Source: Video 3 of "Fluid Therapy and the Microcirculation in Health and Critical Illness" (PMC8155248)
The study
A review of how the smallest blood vessels (arterioles, capillaries, venules) are built and regulated, how they behave in health, haemorrhage and sepsis, and how fluid therapy and monitoring relate to them.

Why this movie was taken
It is the sepsis example in a set of three clips; the others show a healthy dog and a dog in haemorrhagic shock. It was filmed in a dog with septic peritonitis by sidestream dark-field microscopy, using a hand-held camera on a tissue surface. No dye is used: green light (530 nm) is absorbed by haemoglobin, so red blood cells appear dark on a paler background, and vessels are seen through the red cells inside them. The method is limited to mucosal or serosal surfaces; the exact site, the dog's treatment, frame interval and scale are not given. Single greyscale panel, no clock or scale bar. The last frame is much darker overall than the first; the paper does not explain this.

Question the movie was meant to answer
In a dog with septic peritonitis, how are the small vessels distributed, and how do red blood cells move through them?

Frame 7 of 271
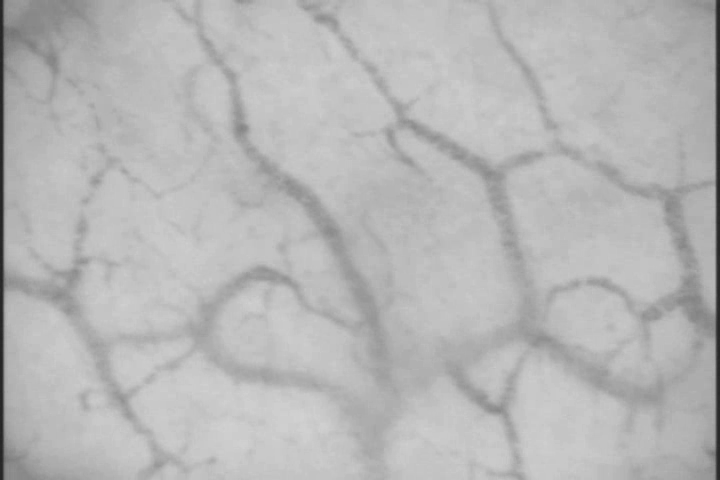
The mucosal or serosal surface of this septic dog is supplied by a network in which arterioles set the inflow, capillaries one red cell wide exchange oxygen with the tissue, and venules collect the blood. Haemoglobin absorption shows only the red cells, so the vessel wall, its glycocalyx and any vessel carrying plasma alone stay invisible. In sepsis, other work describes glycocalyx shedding, stiffer red cells, sticky leukocytes and failing arteriolar control, which together leave some capillaries stalled or empty beside others that still flow. The movie tests whether perfusion here is that uneven.

At this moment the larger vessels hold nearly continuous red cell columns. They join and widen toward a blurred, probably deeper trunk, which suggests collecting venules, though flow direction is needed to confirm it. The finer vessels are less evenly filled: a thin branch on the far side of the network is beaded, as if red cells alternate with plasma gaps, and a short side branch in the close-up holds dense clumps. Wide stretches of tissue between the venules show few capillaries. Those capillaries may lack red cells, lie out of focus or be naturally sparse at this site. One still frame cannot separate flowing blood from stagnant blood.

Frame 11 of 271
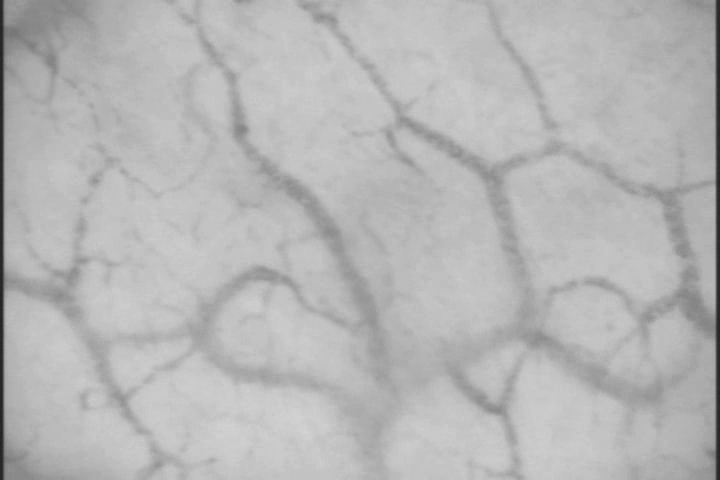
Red cells are moving, and in this part of the network they leave a shared inlet instead of gathering toward an outlet. Over four frames the grain in the vessel along the close-up's outer side slides about half a vessel width away from the dark junction it shares with the short side branch. The clumps in the side branch meanwhile slide away from that same junction toward the capillaries. A vessel that hands cells on to branches is not collecting from them here, so the outer vessel is better called a distributing vessel. Whether it is an arteriole or a venule linking two parts of the network cannot be told from red cells alone. The pale gaps passing along it are probably plasma between groups of cells.

The oblique capillary meeting the side branch becomes a more continuous line as cells follow a pale gap down it toward the deeper vessel, so it is one of the capillaries being supplied. The arched capillary barely changes, and the pale break near its crest hardly moves. Four frames cannot separate very slow flow from stasis, but neighbouring capillaries on the same side branch already differ clearly in speed.

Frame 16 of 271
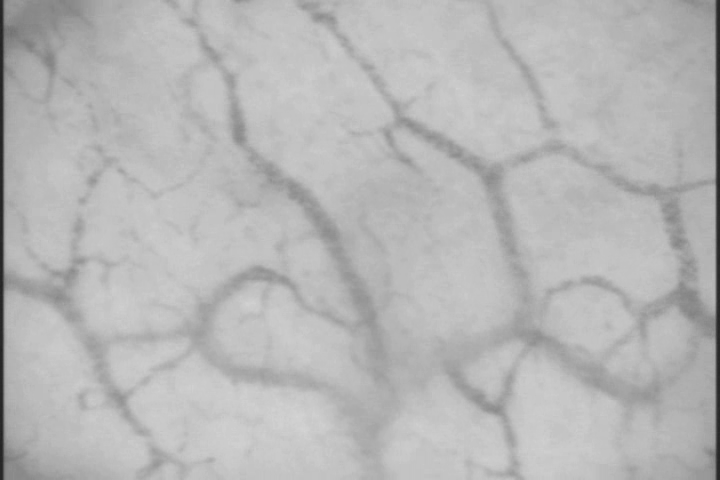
Red cells keep leaving the shared junction by both routes: along the outer vessel, and through the side branch toward the capillaries. Each moves about ten pixels in five frames, roughly half the outer vessel's width, and the grain keeps its pattern as it travels. The texture is therefore made of cell groups being carried along, not cells trembling in place. The side branch goes from distinct clumps to a smoother column as differently packed groups pass. Layout and calibres hold steady, so there is no sign of vasomotion over this interval.

One paler stretch partway down the outer vessel stays in place as the cells around it move through. A fixed bend, a change in depth or a local streaming pattern is more likely there than passing plasma.

The arched capillary again keeps its outline and its pale break. Its cells are stalled or moving too slowly to show over five frames, while the side branch that meets it flows freely.

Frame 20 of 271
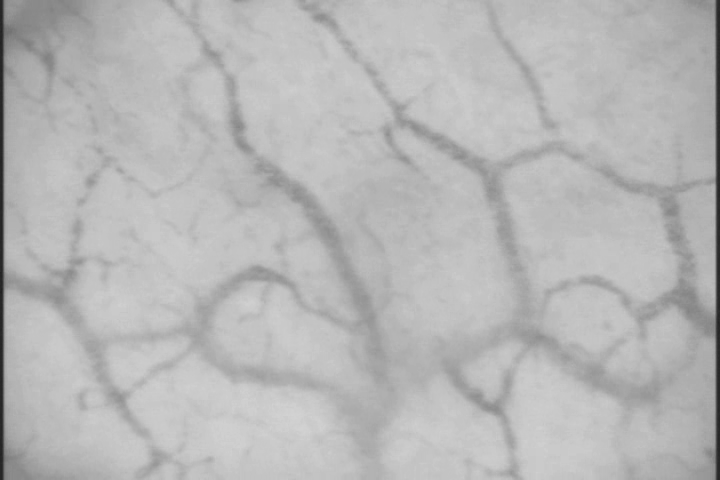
Red cell supply to one capillary is intermittent. The oblique capillary stays joined to the side branch until the last frames, when a pale gap opens at the side-branch end and starts down the vessel while the rest keeps its cells. A plasma gap has followed a train of red cells in, so flow runs from the side branch toward the deeper vessel. Uneven sharing of red cells at the branch point would produce this, and it also occurs in healthy networks.

The outer vessel still carries its grain away from the shared junction, including fine oblique streaks, but only about half as fast as a few frames ago. The thin vessel that feeds the central junction from the other side is meanwhile speeding up. Supply to the network is therefore changing within a fraction of the clip, and not in step everywhere.

The arched capillary and the beaded branch across the network keep their patterns. Both are either stalled or creeping too slowly to see over four frames. Vessel widths remain steady.

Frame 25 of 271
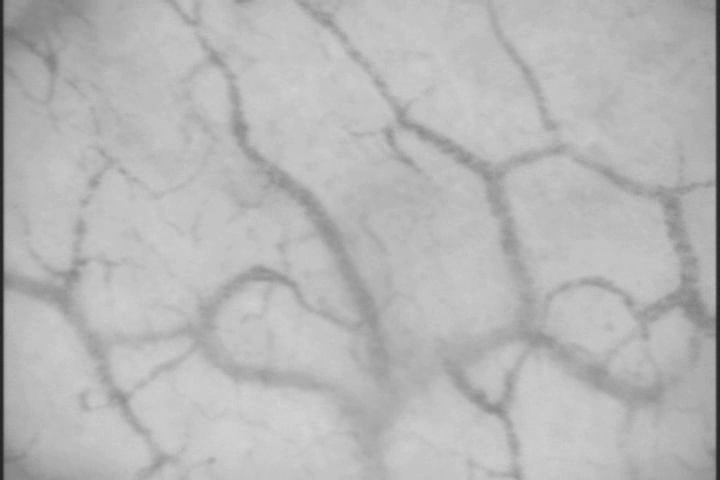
Blood in the larger vessels moves in pulses, and part of the network briefly runs backwards. By frame 22 the outer vessel has slowed; at about frame 24 its cells surge away from the shared junction at roughly three times that speed. In the thin vessel that feeds the central junction, the cells do the reverse: they rush toward the junction around frames 22 to 23, then slip back by frames 24 to 25. The tissue also darkens slightly as the surge begins, as extra blood entering would make it do. This is probably a heartbeat reaching the network, with pressure from one inlet pushing back on the other.

The plasma gap in the oblique capillary travels on toward the deeper vessel and lies near mid-vessel by the last frame, with cells returning behind it. That supports flow from the side branch to the deeper vessel.

The outer vessel's pattern ends in coarse crosswise bands, possibly red cell clusters separated by plasma, as aggregation in slow flow can produce. The beaded branch keeps its beads, and no vessel clearly changes calibre.

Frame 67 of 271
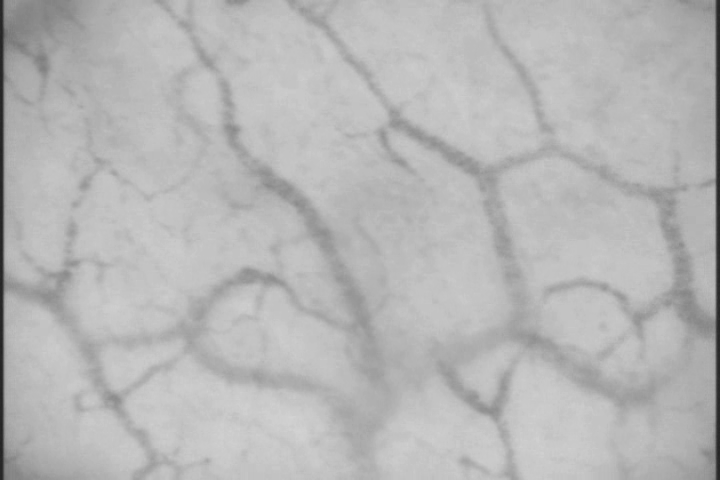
The pulse repeats, at about frames 42 and 60, so the cycle lasts about 18 frames and is probably the heartbeat. At each beat the outer vessel surges, while cells in the thin vessel feeding the central junction rush forward and then halt or slip back, so their net progress is small. The central venule also moves unevenly, but its cells advance toward the deeper trunk, so it is draining. A dark knot at its upper bend stays put, probably from vessel shape or depth.

The arched capillary is not stalled. The pale break that sat near its crest has been carried slowly into the limb leading to the central junction, with cells following. The break was therefore a plasma gap, and flow runs from the side branch to the central junction at about one capillary width per beat. The oblique capillary, fed from the same branch, refills and empties several times in this span.

The beaded branch is close to stasis: its beads rock slightly with each beat but keep their order and shift hardly at all. No wide, sparsely supplied area visibly gains capillaries.

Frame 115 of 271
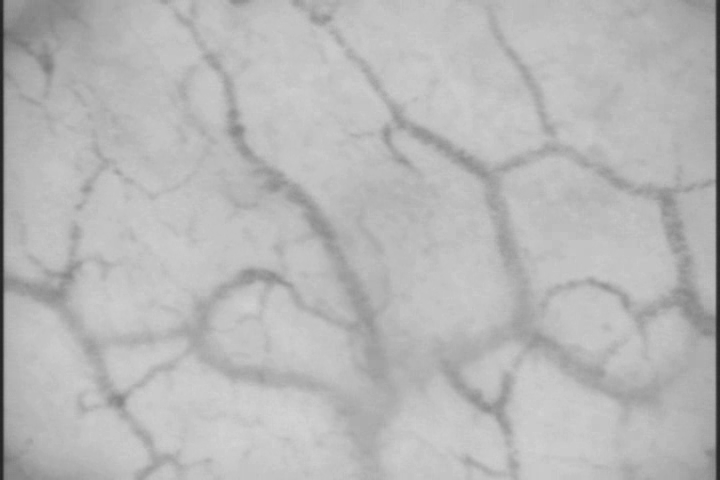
Two capillaries fed by the same side branch move their cells at very different speeds. In the oblique capillary, a pale gap opens at the side-branch end around frame 111 and lengthens toward the deeper vessel as the last cells ahead of it move on. Cells cross this capillary in roughly ten frames. The arched capillary creeps the same way, from side branch to central junction, about fifteen times more slowly; its inner limb fills again as the next column of cells arrives.

The V-shaped capillary is fed from the central junction. Its arm there swaps part of a dense column for a thin, faint line, and this plasma gap slides down toward the apex. From the apex, cells pass on into the vessel below, while the dense column in the V's other arm stays almost still. One bifurcation thus holds a flowing and a nearly stagnant branch side by side.

The outer vessel keeps surging with each beat at steady calibre. Supply varies locally without visible vasomotion, compatible with septic heterogeneity but not specific to it. The sparse areas gain no obvious capillaries.

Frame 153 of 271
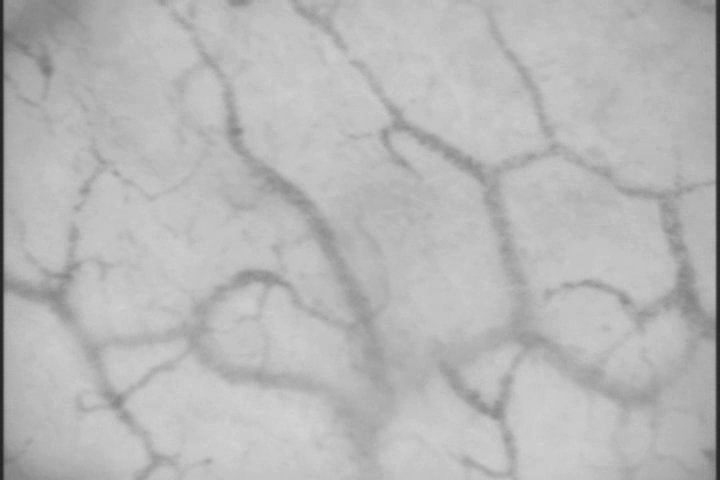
The arched capillary keeps creeping, and a plasma gap now travels through it. By frame 135 its cells form a shorter, denser column with a blunt inner end, which looks like a block. The pattern within the column nevertheless goes on sliding toward the central junction at about its earlier pace. The blunt end is the front of the next column, and the empty limb beyond it is plasma passing into the junction. A dark knot lingers near the side branch, probably cells crowding at the entrance before they are drawn in.

The short capillary stub beside the oblique capillary loses most of its dark cells because a pale gap enters at its far end and moves toward the junction with the side branch. Its flow is therefore directed into that junction, whose cells leave by the oblique and arched capillaries. The oblique capillary still alternates between a continuous and a broken line.

The side branch carries alternating streams of grain, and the outer vessel still surges with each beat. Slow and fast capillaries side by side fit septic heterogeneity without identifying its cause. Calibres hold, and the sparse areas stay sparse.

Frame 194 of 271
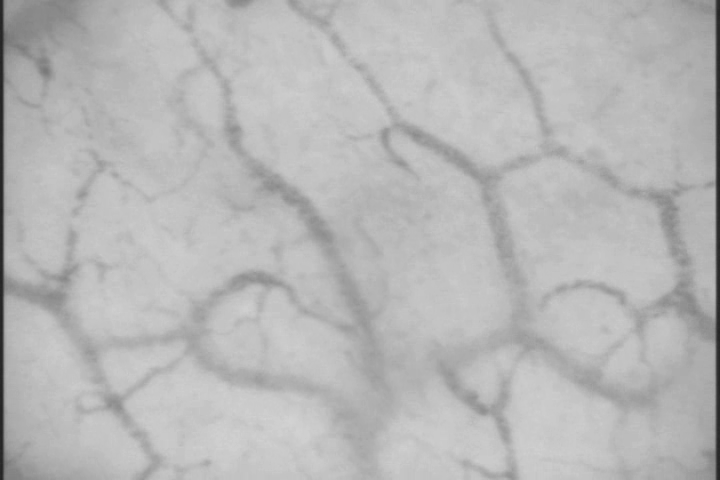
Flow below the V-shaped capillary nearly stops. At first cells pass from the central junction down the V's arm, through the apex and on into the vessel below, faster than at any earlier time. After about frame 187 that lower vessel barely advances. The V's other arm has stayed almost motionless for most of this stretch, with a pale notch separating its dense column from the cells passing the apex. Something downstream in the lower vessel has probably raised its resistance or lowered its driving pressure, but the cause lies outside the frame.

The arched capillary goes on creeping toward the central junction. Another plasma gap passes through its inner limb between about frames 160 and 190, so its blunt inner end lasts only until the following column arrives.

In the short stub, the pale gap reaches the side-branch junction by about frame 170 and cells follow, so the emptiness was temporary. The oblique capillary keeps alternating between broken and continuous.

The outer vessel moves from crosswise bands back to grain at steady calibre, still surging with each beat. The sparse areas still gain no obvious capillaries.

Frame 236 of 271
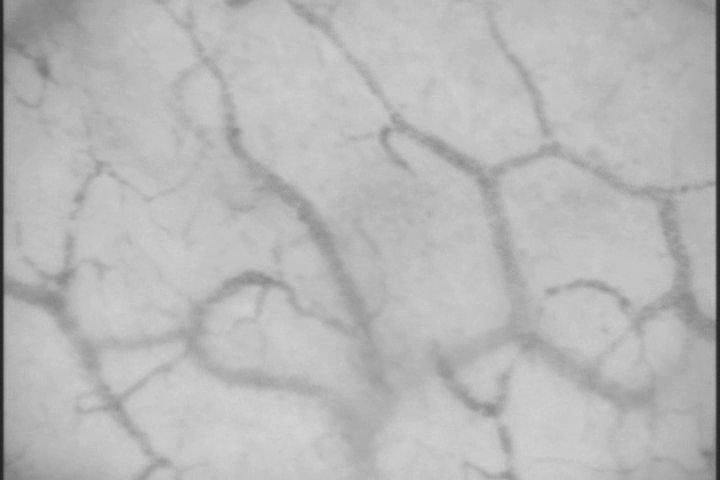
Red cells switch routes at the apex of the V-shaped capillary. The vessel below it barely moves until about frame 222, and the cells arriving from the central junction now turn into the other arm, where the column that had been nearly still begins to creep away from the apex toward the deep trunk. By about frame 212 the two arms form one continuous curve of cells. When the lower vessel moves again, its column pulls away from the apex and leaves a pale gap, probably plasma, because the cells are going the other way. A small change in pressure between two outlets could cause such a switch; no change of calibre is visible at the fork.

The arched capillary keeps creeping toward the central junction. Its faint leading cells drain out of the inner limb by about frame 234 and leave the next column's blunt end behind a plasma gap.

The thin capillary joining the top of the outer vessel carries separate beads toward that vessel, consistent with spaced red cells in plasma. The outer vessel goes from crosswise bands to finer grain at steady calibre, still pulsing. The sparse areas remain sparse. Flow is unevenly shared, but sepsis need not be the sole cause.

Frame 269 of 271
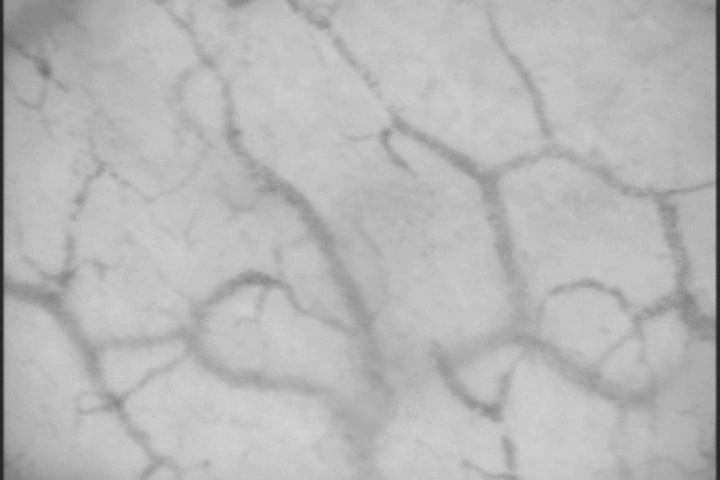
The arched capillary delivers one more column of cells to the central junction. Its blunt end lies near the bend at frame 245, then advances into a longer, fainter tail by frame 269 at the same slow creep as before. The plasma gap ahead of it has passed out through the limb, so what fills and empties here is the spacing of cells in a slow stream.

Below the V-shaped capillary, the lower column pulls farther from the apex at about frame 241, with a beat, then holds almost still, so the plasma gap persists. The V's other arm continues its slow creep away from the apex, so cells from the central junction still leave by that route.

The thin vessel feeding the central junction breaks into separate beads as plasma gaps widen between its cells, and these still rock back and forth with each beat. The outer vessel keeps surging forward at steady calibre.

Overall, creeping capillaries lie beside fast ones and beside pulsing larger vessels, and the sparse areas never fill. That heterogeneity fits sepsis, but this clip cannot show whether glycocalyx loss, stiff red cells, leukocytes or failed arteriolar control causes it.

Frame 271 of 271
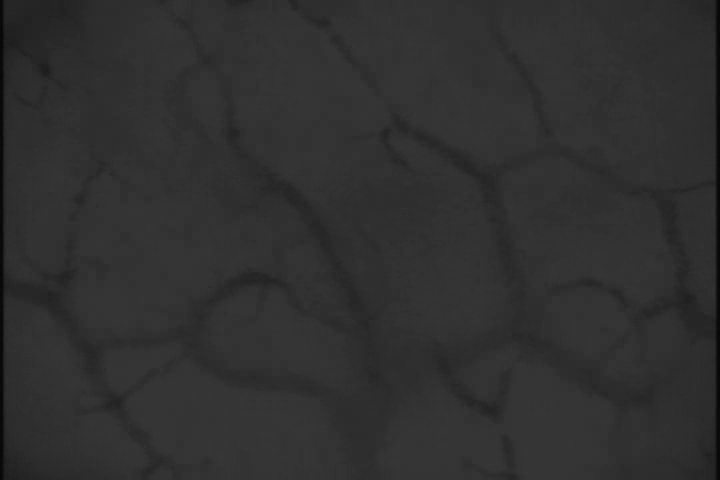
The microcirculation shows no resolvable change over these last two frames. Tissue and vessels darken together, by the same proportion across the whole field, while every branch keeps its course and calibre, so this is a video fade or loss of illumination. Blood pooling or leaking into the tissue would darken particular regions and blur vessel edges. A fall in oxygenation would also be a poor explanation, because oxygenated and deoxygenated haemoglobin absorb almost equally near 530 nm.

The arched capillary still holds its dense red cell column, and the plasma gap below the V-shaped capillary persists into the last frame. The arch's faint tail toward the central junction and several fine capillaries are barely visible by then, but with so little contrast left this cannot be read as red cells leaving. The clip therefore ends with uneven capillary filling beside well-filled larger vessels, and with no sign that the sparse areas had recovered supply.

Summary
Red cells reach this tissue through narrow capillaries and leave toward a deep trunk; only haemoglobin makes them visible. The outer vessel and its side branch are supplied by a vessel entering at a shared junction, so they distribute blood and do not collect it there. From the outer vessel, cells run through a connecting vessel to the central junction and toward the trunk. The central venule also runs toward the trunk. Flow is pulsatile, with a cycle of about 18 frames, probably the heartbeat: the outer vessel surges while cells in the thin vessel feeding the central junction rush forward and then slip back (for example frames 22–25).

The capillaries differ greatly in speed. The oblique capillary is crossed in about ten frames, while the arched capillary, on the same side branch, creeps about fifteen times more slowly from frame 7 to frame 269. Plasma gaps travelling through it made it look blocked (frames 135–153, 165–187, 234–245). The beaded branch is close to stasis. At the V-shaped capillary, cells first went down into the vessel below; after about frame 187 that vessel nearly stopped, and by frame 212 cells had turned into the other arm. Calibres stayed steady. The darkening at frames 270–271 is a video fade.

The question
The movie answers this partly. The small vessels form an uneven network with wide areas containing few visible capillaries. Red cells pulse through the larger vessels, swing to and fro in some, and in neighbouring capillaries run fast, creep or nearly stand still (frames 67, 115, 153, 212 and 245 show this best). In experimental and human sepsis, reduced capillary density and stopped or intermittent capillaries close to well-perfused ones are characteristic (PMC3224481).

Vessels with visible red cells cover about 16% of this field, against about 22% in the healthy dog's clip and 11% in the haemorrhagic one, but the sites and magnifications are not known to match. In the healthy vessels sampled, no slowly moving cells could be followed. In the haemorrhagic dog, capillaries also creep, pause and restart. Slow, uneven capillary flow therefore separates this clip from the healthy one but is not specific to sepsis. Plasma-only vessels are invisible, arterioles are not securely identified, and the missing scale and frame interval prevent absolute speeds.

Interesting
First, two capillaries on one side branch differ about fifteenfold in speed for the whole clip. Higher resistance in the arched capillary, from stiff or sticky cells or a narrow lumen, or a small pressure difference between its ends could explain this. I am sure of the difference, not of the cause. Labelled leukocytes and plasma, with pressure measurements, could separate these.

Second, flow at the V-shaped capillary changed route without visible calibre change (frames 187–242). A downstream change in resistance, such as a temporary plug beyond the field, is one possible cause. I am confident of the switch and unsure of the reason. A wider field including both outlets would test it.

Third, cells in the thin vessel feeding the central junction reverse with most beats. Pressure arriving through the outer vessel could push back on a weaker inlet, though pulsation of the deep trunk or probe pressure could contribute. A recording with an electrocardiogram and varied probe pressure would tell them apart.

